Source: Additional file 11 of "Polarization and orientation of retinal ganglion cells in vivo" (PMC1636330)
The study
The authors film retinal ganglion cells (RGCs) differentiating in live zebrafish embryos by 4D confocal microscopy, and ask whether the surrounding retinal tissue influences where the axon emerges and how it is oriented. They compare wild type with embryos in which the polarity of the retinal neuroepithelium is disturbed.

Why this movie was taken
The embryo received nok morpholino (label "nok MO"); the low doses described in the paper give RGCs in abnormal positions while largely leaving the retinal pigment epithelium in place. The single grey channel is most likely membrane-targeted GFP driven by the ath5 promoter (ath5:gap-gfp), which marks RGCs and their precursors; the caption does not name the marker. The arrow marks the cell body of an RGC on the apical (outer) side of the retina, the arrowhead its neurite. Labels give dorsal, ventral, temporal, periphery and lens; "NV" is not explained. The optic nerve exit is at the back of the eye. Filming starts at 48 h after fertilization; the clock runs from 0 to 16 h 30 min, about 10 min per frame. Scale bar 15 µm.

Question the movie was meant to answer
How does the neurite of a misplaced RGC behave over time, and in which direction does it run within the eye?

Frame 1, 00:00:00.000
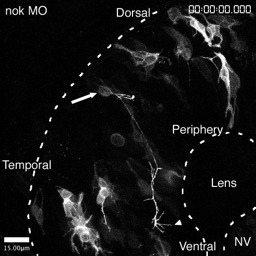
Retinal ganglion cells (RGCs) are the retina's output neurons. In other work on zebrafish, newborn RGCs span the neuroepithelium, settle at its basal, lens-facing side and send an axon from their basal end along the inner surface to the optic nerve exit at the back of the eye. Nok, a scaffold protein of the Crumbs complex, helps maintain the neuroepithelium's apical-basal polarity. Lowering it disorganizes the tissue, so the film can test whether a misplaced RGC still extends and steers its axon.

Marked cells lie scattered across the retina, singly and in clumps, from near its outer edge to near the lens, rather than in one layer beside the lens. The arrowed RGC sits near the apical edge but is already clearly polarized: its thin neurite leaves from the side facing the retinal interior and runs roughly 80–90 µm inward and then ventrally past the lens. Its tip spreads several filopodia, as an exploring growth cone does, and short side branches line the distal part. A second, short process loops close to the soma, perhaps a dendrite or a rival neurite. The long one is probably the axon. It began before filming, so its initiation went unseen, and a still frame cannot show whether it is advancing.

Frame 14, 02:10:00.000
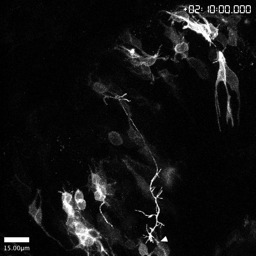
The misplaced RGC keeps its neurite polarized and heading ventrally, but growth is uneven. The tip advances roughly 10 µm in the first 40 minutes, then stalls with its filopodia still spreading and withdrawing. After that, the distal shaft, nearly bare at 1 h, grows side branches, the longest reaching temporally. Perhaps the growth cone has met poorer guidance or adhesion and actin-driven protrusion is shifting to the shaft. The short process by the soma also branches, favouring a dendrite-like neurite without proving it.

Near the peripheral lens margin, another cell sends out a second lensward process between about 1 h and 1.5 h; it reaches about 30 µm, parallel to the first, so protrusion is not confined to one site.

In the temporal-ventral clump, a cell rounds up, then is replaced by two small adjoining cells by 2:10, probably a precursor dividing. It lies well inside the apical edge, where retinal mitoses normally occur, consistent with disturbed polarity.

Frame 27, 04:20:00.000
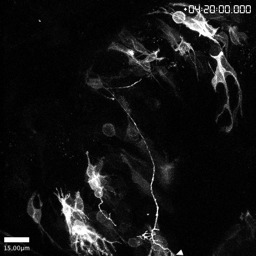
The misplaced RGC gets past its stall by splitting its growth cone and then favouring one arm. From about 2:50 the tip carries two arms, one temporal and one ventral, pointing away from the temporal side. The temporal arm lengthens until 3:40, then shrinks to a short tuft, while the ventral arm advances to about 15 µm beyond the fork. The shaft sheds its side branches over the same period and is almost bare by 4:20. Those branches were therefore transient, perhaps losing microtubule support as growth concentrated in the winning arm.

Near the soma, two processes remodel in opposite ways. The short one loses its branched tuft by about 3:20 and remains as an unbranched process ending beside the axon, which weakens my dendrite reading. From about 3:00 a separate smooth process appears on the other side of the axon's base and reaches about 18 µm, heading dorsally and peripherally; it could be a rival neurite or a collateral of the proximal axon.

The adjoining pair in the temporal clump elongates and sprouts processes, supporting division, while the clump fans neurites ventrally. In the dorsal cluster a cell has rounded up by 4:00, perhaps for mitosis, but it has not divided. The peripheral cells' lensward processes curl and cross without advancing much.

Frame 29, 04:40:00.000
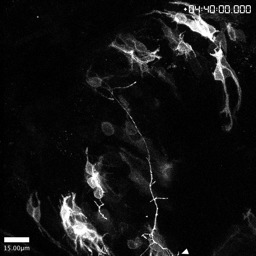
The RGC's axon shaft is branching again even as its ventral arm keeps its lead. A spur about 2 µm long at 4:30 becomes a straight branch of about 8 µm by 4:40, pointing away from the temporal side, with shorter spurs opposite and closer to the soma. That speed and thinness suggest actin-driven filopodia, which may or may not recruit microtubules. Shaft protrusion therefore recurs, which weakens my idea that growth in the winning arm suppresses it. The rejected temporal arm shrinks to a short curl. The ventral arm survives, but it runs to the edge of the view, so its advance cannot be measured.

Other neurites are also still labile. Below the small temporal clump, a winding neurite pulls its tip back about 6 µm, mostly by 4:30, then forks near its soma. A peripheral cell withdraws one of its lensward branches.

The rounded dorsal cell becomes smaller and oval by 4:40. It may have finished mitosis, but I see no clear daughter pair.

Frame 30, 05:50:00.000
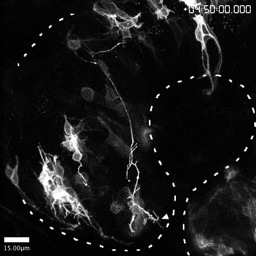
By the on-screen clock only 10 minutes pass, but the misplaced RGC remodels its axon shaft strongly. The straight side branch is reduced to at most a stub, and a new branch about 10 µm long drops from almost the same place toward the temporal-ventral side, with paired spurs closer to the soma. Losing one branch and growing another within minutes suggests fast actin-based protrusion that microtubules have probably not stabilized, though focus may also have shifted.

The view has been re-centred, so the leading arm's end is now visible. It carries a small branched tip near the outlined ventral edge of the retina, where the gap below the lens is probably the optic fissure. A second thick process runs ventrally over neighbouring cells; I cannot tell whether it belongs to this axon.

The smooth process near the soma gains about 5 µm and reaches the dorsal cluster. It now appears to join the axon roughly 8 µm from the cell body, so it is probably a collateral of the proximal axon rather than a rival neurite from the soma. Below the small clump, the winding neurite loses its fork. The lensward processes hardly change.

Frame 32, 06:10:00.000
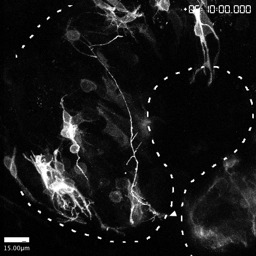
The misplaced RGC keeps its leading arm moving while its shaft goes on testing side branches. Between 4:50 and 5:10 on the on-screen clock, the tip gains about 3–5 µm and reaches the outlined ventral edge near the gap below the lens, still carrying fine filopodia. The temporal side branch forks at its end, then shortens to about 7 µm, while a new branch of similar length grows from the opposite side. This turnover again looks like actin-based exploration without stabilization. The thick ventral process persists, its parent still uncertain. The process near the soma stops gaining, perhaps because it has met the dorsal cluster.

Other cells are equally active. A peripheral cell extends a branch temporally along the lens margin and its hooked neighbour straightens. In the small clump, a cell sends out a roughly 7 µm dorsal process within 10 minutes, and the winding neurite regains about 4 µm. Beside the axon, an irregular cell becomes round by 5:10, possibly entering mitosis.

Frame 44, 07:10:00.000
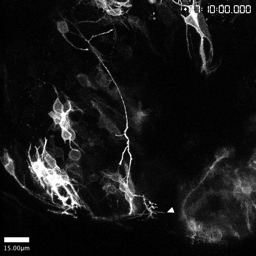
The misplaced RGC now keeps a shaft branch while its axon tip explores without clear net advance. Over two hours by the on-screen clock (5:10 to 7:10), the temporal side branch grows to about 12 µm and holds for the last hour, so microtubules have perhaps entered it; my view of this branch as unstabilized no longer fits. The growth cone sends a roughly 15 µm filopodium past the ventral edge at 5:50, withdraws it, probes again at 6:30, then ends as a small branched tuft, so it may be pausing at a boundary or choice point. The neurite near the soma shortens by about 5 µm.

A fine neurite from the temporal side extends along the ventral margin until it passes the thick process and nears this tip, suggesting that several neurites converge there. The small clump's winding neurite largely retracts after 5:50.

Beside the axon, a round cell at 5:50 gives way to an adjoining pair by 6:10, probably a division, and the cells there then become irregular.

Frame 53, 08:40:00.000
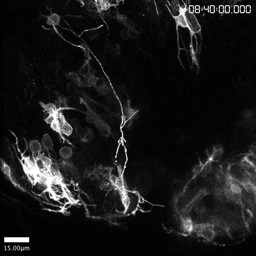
The misplaced RGC's axon keeps exploring without clear net advance, which strengthens the idea of a pause at the ventral margin. Its tip extends a filopodium at 8:10, withdraws it by 8:20, then extends another by 8:40, beside a curled branch. The temporal shaft branch stays near 11 µm, making stabilization more plausible. Just closer to the soma, the temporal spur disappears, while a lens-side branch appears by 8:00 and, after remodelling, reaches about 12 µm. A short new process also leaves the soma region.

Neurites from across the ventral gap become visible along the margin by 8:10, the nearest ending in a forked tip facing the gap. Together with the thickened neurite from the large temporal clump, they suggest convergence on a common route, although focus drift could help reveal them.

The small clump sends an arched neurite lensward. The nearby round cell stays round for 90 minutes without dividing, longer than a typical embryonic zebrafish mitosis, so rounding alone is weak evidence of division here.

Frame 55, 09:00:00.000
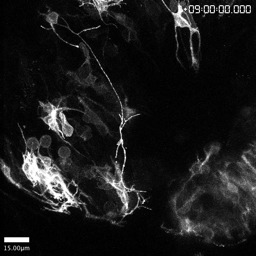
The misplaced RGC's growth cone is still sampling the ventral margin without moving forward. The filopodium it held out at 8:40 is pulled back by roughly 7 µm within 10 minutes, and by 9:00 several short filopodia fan from the tip, which favours a prolonged pause over steady growth. The temporal shaft branch persists near 11 µm. The lens-side branch changes shape at 8:50 but ends near its former length, so it is retained though still plastic.

A second process from the soma, which seemed to meet the axon at 8:40, now ends in a bright tip about 3 µm short of it, so the two are probably separate neurites.

From the small clump, a thin ventral neurite appears roughly 10 µm longer after 8:50, although some of it may have come into focus. Above the large clump, an oval cell becomes round by 8:50 while keeping a thin stalk. Neuroepithelial cells can keep their basal process through mitosis, but it has not divided. The older round cell still shows no division.

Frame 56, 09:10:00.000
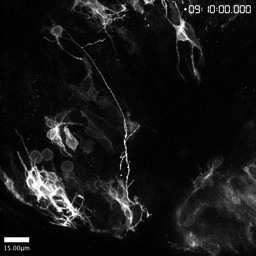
The misplaced RGC's growth cone draws in its filopodia, so its pause at the ventral margin continues. The fan at 9:00 becomes a compact, bright-tipped tuft about 2–4 µm shorter on its lens side, while the curled branch persists. In the same 10 minutes, the shaft just behind the tip sends out a new lens-side spur about 5 µm long, consistent with actin protrusion shifting to the shaft when the tip is not advancing. The temporal and lens-side branches stay near 10–11 µm, although the latter swings to a steeper angle. The second soma process does not advance.

The small clump's ventral neurite is now bright only close to the clump, with a faint trace beyond. Since the tissue has drifted and focus seems changed, its gain at 9:00 was probably partly focal. The neighbouring teardrop cell becomes angular at its ventral end. Near the lens margin, a peripheral cell's outer branch no longer joins its neighbour, and the neighbour's swollen tip tapers, suggesting continued remodelling. The round cells still show no division.

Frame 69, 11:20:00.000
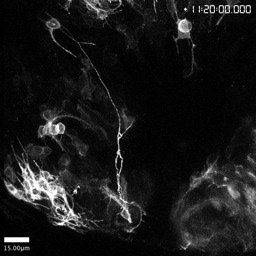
Marked precursors are still dividing deep inside this disorganized retina. Beside the small clump, the teardrop cell is spindle-shaped at 10:20, round by 10:40 and replaced by two small adjoining cells by 11:20, strongly suggesting mitosis within about an hour and away from the apical edge. One of the dim round cells also gives way to an adjoining pair by 11:00, so long rounding there may have been a slow or delayed mitosis rather than a sign against it. Near the lens margin, another cell rounds up at 9:30 but has not clearly divided by 11:20, while neighbouring processes thin and shorten.

The misplaced RGC's growth cone loses most of its tuft but keeps its curled branch, an arc of nearly 20 µm that ends at the ventral margin. At 11:10 this branch briefly sends a filopodium of about 7 µm along the margin, so exploration may be shifting to it, without lasting gain. The temporal shaft branch bears extra spurs at 9:30 and shrinks to about 5–6 µm by 10:30, then regrows from the same site to about 13 µm by 11:20, making a narrow loop with the shaft. Its length is therefore labile, while its branch point is perhaps more stable. The lens-side branch persists; the collateral near the soma shortens to about 8 µm by 10:50. A neurite from the large clump reaches toward the axon tip by 10:40, then shortens.

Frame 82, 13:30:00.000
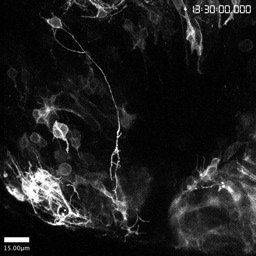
The misplaced RGC transfers its growth cone to the curled branch. Between 11:40 and 12:10 the old lens-facing tip withdraws, while the curled branch thickens and pushes a process about 15 µm along the ventral margin into the gap. That process thins to a filopodium by 12:20, and further probes into the gap up to 13:00 are also drawn back, leaving a star of filopodia at the ventral edge by 13:30. The axon has changed its leading tip without clear net advance.

The temporal shaft branch sprouts spurs at 11:40. By 13:30 it runs roughly 17 µm alongside the axon toward the ventral margin, with a free end and a rung-like link to the shaft; perhaps it adheres to its parent axon as it would to a bundle. Two others are lost after hours: the lens-side branch is a stub by 12:50, and the collateral near the soma disappears between 11:30 and 12:10, so long persistence did not mean permanence. The second soma process now reaches the axon and stays there, although contact could be only apparent in projection.

Beside the small clump, the newly divided pair shifts lensward and grows a ventral neurite of about 8–10 µm by 13:10, consistent with early differentiation. Near the lens margin, the round cell elongates by 12:50 without a clear daughter pair.

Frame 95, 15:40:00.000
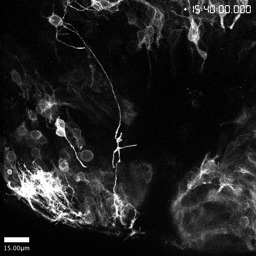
The daughters of the recent division are now differentiating: one or both send out a polarized, probably axonal neurite. At 13:50 two short processes compete. The more ventral one is gone by 14:10, and the lensward-ventral one then grows from about 9 to 22 µm by 15:00, sprouting a brief side spur before stalling. Speed near 15 µm/h suggests microtubules following a growth cone. It heads lensward and ventrally, as the misplaced RGC's axon does, so directional cues probably persist despite the disturbed polarity.

The misplaced RGC still makes no clear net advance at the ventral margin. From 14:20 to 15:10 its tip holds a filopodium of about 8 µm across the margin, pointing back toward the temporal side, then withdraws it and spreads along the margin by 15:40. The branch beside the shaft bends until its end meets the axon, then frees itself and ends about 5 µm shorter. Between 15:20 and 15:40 the shaft sends out a straight lens-side branch of about 11 µm, again fast enough for filopodial, actin-driven protrusion. The second soma process stays beside the axon.

Near the lens margin, a peripheral cell resolves from an irregular, two-armed form into a spindle with one swollen, growth-cone-like tip, perhaps consolidating a single leading process.

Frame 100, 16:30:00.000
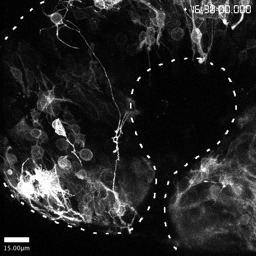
The misplaced RGC ends the film still exploring, with its axon held at the ventral retinal margin. The growth cone sends a thin filopodium along the margin into the gap at 16:00 and withdraws it by 16:10. The branch beside the shaft shrinks to about 5 µm by 15:50 and stays a stub. From a site about 7 µm closer to the soma, a different temporal branch swings out to about 11 µm at 15:50 and 15 µm at 16:20, and is gone at 16:30, while thin strands reach back toward the lens surface. Such rapid reversals fit actin-driven probing without lasting stabilization. The second soma process now ends several micrometres short of the axon, so my view that it stayed there no longer holds.

The newborn daughters' neurite retracts from about 22 to 12 µm by 16:20, then extends a thin tip about 10 µm past a small swelling, so early axon-like growth is reversible. A neighbouring cell's neurite becomes clearer as it joins the distal axon, consistent with convergence.

Overall, this RGC kept one long inward, then ventral, neurite despite its wrong position. Surviving cues probably guided it, but no exit from the eye is visible.

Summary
RGCs normally settle beside the lens and send an axon along the inner retinal surface to the optic nerve exit. Here, nok knockdown leaves an RGC near the apical edge, yet at 0:00 it already has one long, probably axonal, neurite running inward and then ventrally. The growth cone stalls around 0:40, forks by 2:50 and favours its ventral arm after 3:40. The tip reaches the ventral margin by about 5:10, then probes with filopodia until 16:30 without clear net advance. It does change its leading tip: the lens-facing end withdraws between 11:40 and 12:10, and a curled branch present by 8:40 takes over. Side branches form and shrink along the shaft, some within 10 minutes and others after hours, while the main path stays in place. This fits a stable, probably microtubule-supported shaft with actin-driven exploration. Near the soma, an axon collateral grows to about 21 µm and is lost by 12:10. Around the RGC, marked cells probably divide deep in the tissue (by 2:10, 6:10, 11:00 and 11:20). After the last division, one or both daughters grow a lensward-ventral neurite to about 22 µm by 15:00, then partly retract it.

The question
The movie answers this partly. The misplaced RGC's neurite runs from the apical side into the retina, then ventrally past the lens to the ventral margin, near what is probably the optic fissure. Frames 0:00 and 4:40 show the direction. Frames 4:50–5:10 show arrival, and 8:40, 12:10 and 16:30 show the held path and continued exploration. Growth is therefore directed overall but locally exploratory, so some cues probably survive. Laminin is one candidate: in other work it orients RGC axons, and RGCs in nok mutants that touch the pigment epithelium's basal lamina polarize upside-down [PMC3087191]. Another movie of this study shows such a contrast, an apical RGC in a nok mutant that withdraws its inward process and extends along the apical surface. The axon's emergence preceded filming here, no exit from the eye is seen, and depth is lost in these flat views. One cell cannot identify the cue.

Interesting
First, the growth cone stays at the ventral margin for about 11 hours, even after changing its leading tip. It may lack an exit cue or contact with pioneer axons; in Dcc mutant mice some RGC axons stall at the optic disc [PMC7062470]. I am fairly sure of the pause, but unsure of the cause, and phototoxicity or growth in depth could contribute. Test with full z-stacks, optic-stalk and netrin labels, and wild-type RGCs transplanted into morphants.

Second, branches can fail or recover after hours. The lens-side branch is a stub by 12:50, whereas the temporal one shrinks to about 5–6 µm by 10:30 and regrows from the same site by 11:20. A branch point may be more stable than its branch. Confidence in the turnover is high, in the mechanism low. Film microtubule and actin reporters together, and compare correctly placed RGCs.

Third, marked cells seem to divide away from the apical edge, and daughters grow neurites within about two hours. Differentiation may proceed despite displaced mitosis. Confidence is moderate, because no chromosomes are visible and daughter fate is unknown. Test with a histone reporter, an apical marker and lineage tracing with RGC markers.

